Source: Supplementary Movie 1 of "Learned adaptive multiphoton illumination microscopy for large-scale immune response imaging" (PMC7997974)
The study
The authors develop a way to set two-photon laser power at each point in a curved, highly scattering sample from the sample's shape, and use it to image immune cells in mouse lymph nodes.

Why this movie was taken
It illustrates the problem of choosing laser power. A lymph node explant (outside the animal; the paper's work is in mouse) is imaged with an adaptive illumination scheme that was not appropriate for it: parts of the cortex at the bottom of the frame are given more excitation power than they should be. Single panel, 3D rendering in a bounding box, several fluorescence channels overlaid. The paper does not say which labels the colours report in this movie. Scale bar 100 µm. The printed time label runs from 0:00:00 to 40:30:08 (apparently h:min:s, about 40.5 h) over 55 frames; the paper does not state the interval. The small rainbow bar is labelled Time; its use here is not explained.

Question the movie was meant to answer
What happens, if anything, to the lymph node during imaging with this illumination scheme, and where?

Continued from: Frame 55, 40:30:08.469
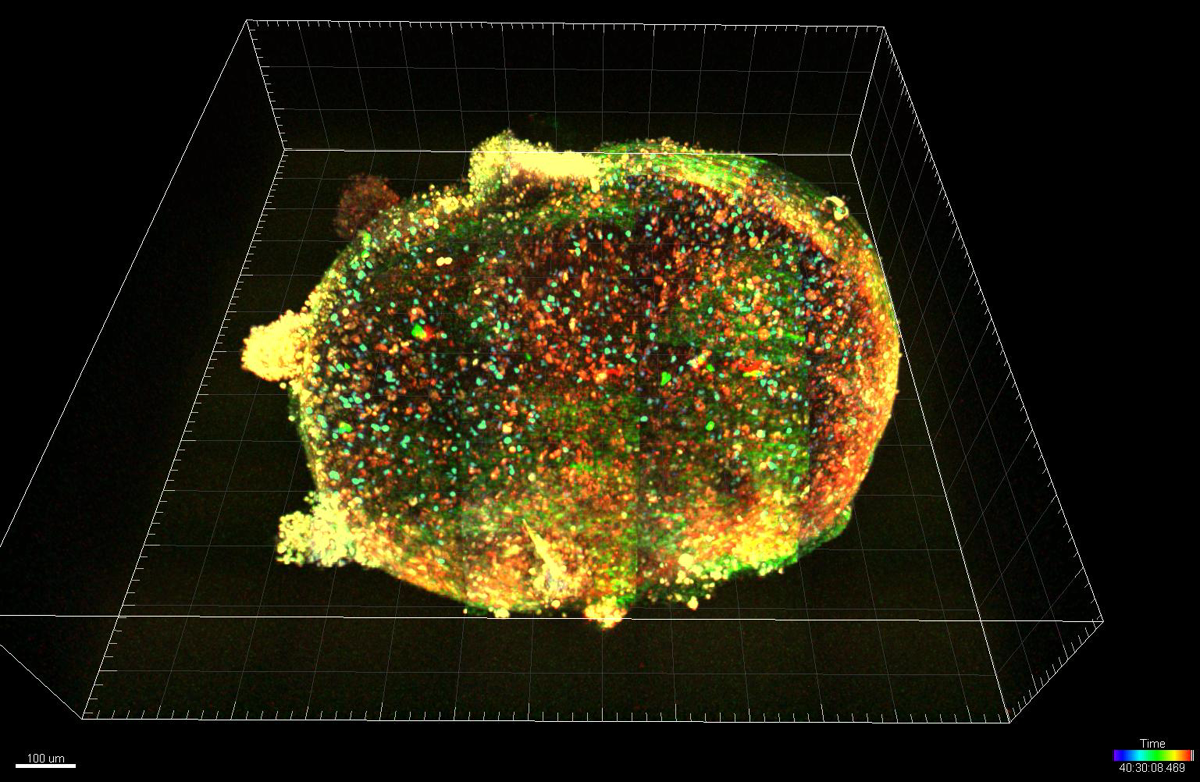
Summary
A lymph node explant keeps lymphocytes and phagocytes within a collagen-bounded stromal network, where they normally crawl and interact. Light reaches these cells unevenly: scattering protects deep cells, while excess power can injure shallow cortex.

Within three hours the cortex began to burst. A blister of cells pushed out at the corner of the overexposed near cortex, and the cortical rim opened on the adjoining flank. Over the next hours parenchyma spilled out there and at the far pole, while the near cortex grew brighter and more confluent. One labelled population faded from the centre, then reappeared from about 13 h, probably through recovered excitation plus migration.

Between 16:30 and 17:15, a saturated lesion appeared inside the near cortex. A cell-poor halo opened around it at about 23:15 and later partly refilled, while the bright structure became rod-like and shifted. From 30:45 cells emerged through the capsule beside it, and another mass grew between flank and far pole. By 40:30 the expelled clusters had compacted and the node was smaller in outline, but interior cells still rearranged, consistent with surviving motility.

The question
Yes: the node is visibly damaged, and its parenchyma bursts out through the cortex. Frames at 0:45–3:00 show the corner blister and the flank gap; 5:15–15:45 show the outflow growing; 16:30–24:00 show a burn and halo inside the overexposed near cortex; and 30:45–36:45 show new outflow beside that burn. The deep interior shows no comparable wound.

The movie answers what happens and where fairly clearly. The cause is less direct: the authors attribute the bursting to excess power, and its onset at the near cortex and adjoining flank agrees. But there is no matched control at lower power, no power readout and no death marker. The far-pole site already carried debris, so a dissection tear could contribute there, and heating cannot be separated from photochemical injury. Brightness changes partly reflect altered excitation.

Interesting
1. Parenchyma leaves at discrete points rather than all along the capsule, and saturated bodies mark the flank gap and the near margin early. Such hot spots may breach the capsule, letting outward pressure from packed lymphocytes extrude cells. I am confident of outflow, less so of the trigger. Imaging collagen and a death dye at graded power, with an unimaged explant as control, would test this.

2. Rounded bodies gather in the burn halo hours after it opens. They could be resident phagocytes, dying cells or tissue settling inward; confidence in recruitment is low. Tracking reporter-labelled phagocytes at shorter intervals, with chemoattractant receptors blocked, would separate these.

3. The node's projected outline shrinks by roughly a tenth in both directions, despite early outward bulging. The near margin and adjacent flank retreat most, beside the sites of outflow, and the near margin stops moving after about 27 h. Lost parenchyma could explain this, as could stromal contraction or fluid loss. I am moderately confident of shrinkage, but perspective limits measurement. Volumetric segmentation, cell counts and myosin inhibition, compared with unilluminated explants, could identify the cause.

